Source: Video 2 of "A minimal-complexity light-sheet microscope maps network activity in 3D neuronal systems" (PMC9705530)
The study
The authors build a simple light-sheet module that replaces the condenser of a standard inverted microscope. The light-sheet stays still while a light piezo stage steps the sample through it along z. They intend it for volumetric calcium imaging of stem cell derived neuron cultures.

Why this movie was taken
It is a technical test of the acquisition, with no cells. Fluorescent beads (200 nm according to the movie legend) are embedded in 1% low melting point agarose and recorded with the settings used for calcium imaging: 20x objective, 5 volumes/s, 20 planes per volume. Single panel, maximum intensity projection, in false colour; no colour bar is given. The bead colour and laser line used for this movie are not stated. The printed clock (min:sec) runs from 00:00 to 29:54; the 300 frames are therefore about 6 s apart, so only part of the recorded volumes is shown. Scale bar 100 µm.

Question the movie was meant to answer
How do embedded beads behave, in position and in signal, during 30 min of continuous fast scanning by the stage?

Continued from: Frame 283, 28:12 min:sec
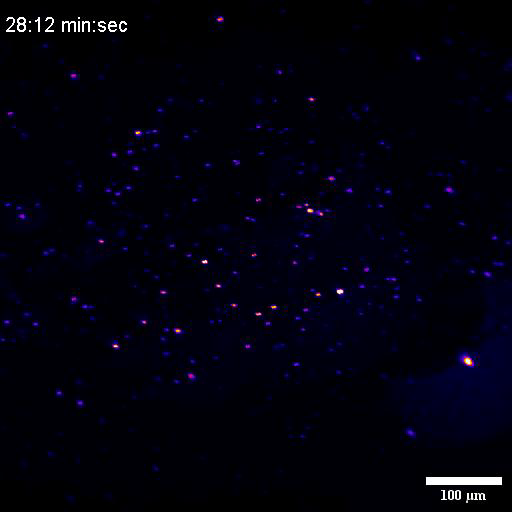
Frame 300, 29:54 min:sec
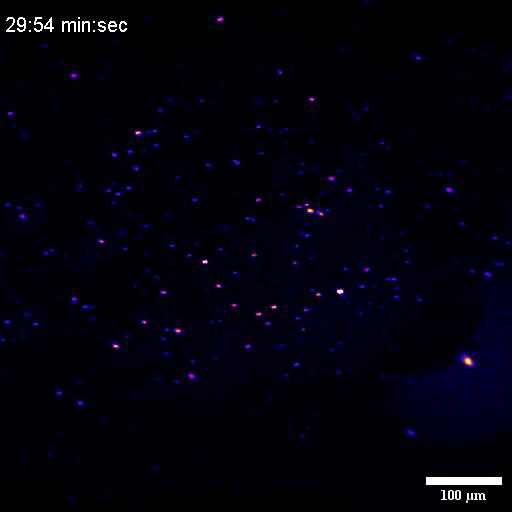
The agarose still holds its beads in place at the end of the run, after about 510 more stage passes and nearly 9,000 in total. Beads in the centre, at both sides and in the presumed aggregate shift right together by about 0.2 µm, so the drift goes on at slightly over 0.1 µm per minute. Bead spacing holds, so 30 min of scanning caused no measurable lateral deformation. The block drift totals about 5.5 µm, of which 5.3 µm is to the right; axial drift remains unseen.

Bead emission recovers from the fourth dip but keeps fading quickly. The typical unsaturated bead loses another 8 to 11% in under two minutes, most beads lose more than 5%, and none of those followed gains that much, including one at upper left, one below the centre and one right of centre. The typical bead now emits about half of what it did at 03:54. The loss is steepest at the end, which plain bleaching would not predict, so changed sampling or alignment probably adds to it. No further dip appears, and none was due before about 33:12, so the rhythm is not tested again. The printed scale bar stayed constant through all four dips, so encoding of the whole picture is an unlikely cause.

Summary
The system contains no cells. Agarose traps fluorescent 200 nm beads, and the piezo carries them through a stationary light-sheet, so each bead emits only as it crosses the sheet. Nearly 9,000 passes in 30 min tested the gel and the dye. The mesh kept its beads: 130 beads followed held their spacing from 00:00 to 29:54, with no shear or shrinkage beyond about half a micrometre across the field and no sudden slip. The gel drifted as a block from the start, first up and right at about 0.45 µm per minute, then mainly right at 0.11 to 0.16 µm per minute after 07:42, totalling about 5.5 µm.

Bead emission rose together by about a third up to 03:54, then declined, slowly at first (under 2% per minute) and fastest at the end (about 6% per minute), to roughly half of its plateau. A few beads gained. All beads also dimmed together four times, from about 12:36, 17:42, 23:00 and 28:06, by between a seventh and more than four-fifths, and recovered within 24 s. These dips were not bleaching.

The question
The movie answers the question partly. It answers clearly for lateral position: fast scanning left the bead arrangement intact, with only a slow common displacement. A neuronal cell body would tolerate this for many minutes, whereas a fixed region on a thin neurite would need registration.

For signal, the answer is a warning: the baseline was not steady. It rose for the first minutes, fell increasingly later and dipped four times. Saturation, compression and the missing colour bar make the sizes approximate and prevent a measurement of bleaching. The projection hides axial movement, and showing one moment in about 30 volumes hides fast jitter. Without a stationary control, nothing can be attributed to scanning. The paper's neuron movie, about 3 min long, shows no field-wide dip in its raw signal, but it is too short to test a five-minute recurrence.

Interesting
First, the shared dips began 5 min 6 s to 5 min 18 s apart. Their recurrence is well supported. The printed scale bar stayed constant, which makes video encoding unlikely, and at the bottom of the deep dips the formerly saturated beads regained their differences, as lower excitation or detection would produce. In the shallower dips at 12:42 and 17:42, saturated and unsaturated beads fell by similar fractions, perhaps because a frame averages normal and dark volumes. In neurons the dips could mimic synchronous calcium changes. Raw frames, a laser power log and non-signalling reference beads would identify the cause.

Second, the late fading accelerated and was somewhat stronger toward the right and bottom of the field, while the haze, which had followed the beads in the early rise and in the dips, stayed level. Simple bleaching should slow with time, so a growing mismatch of sheet, focus and beads is probable, with bleaching added. A few beads even gained, one beside the fading bright bead above and right of centre and one left of centre, below the middle. Bead centroids along z in the raw stacks would test this; in neurons such drift could distort baselines.

Third, the early block drift and the early brightening slowed over the same first minutes, which suggests a common warm-up or settling, although the movie does not show it. Whether the gel, holder or microscope moved is unknown. Beads fixed to the dish, temperature logging, a run with the stage off and a few minutes of waiting before recording would tell.

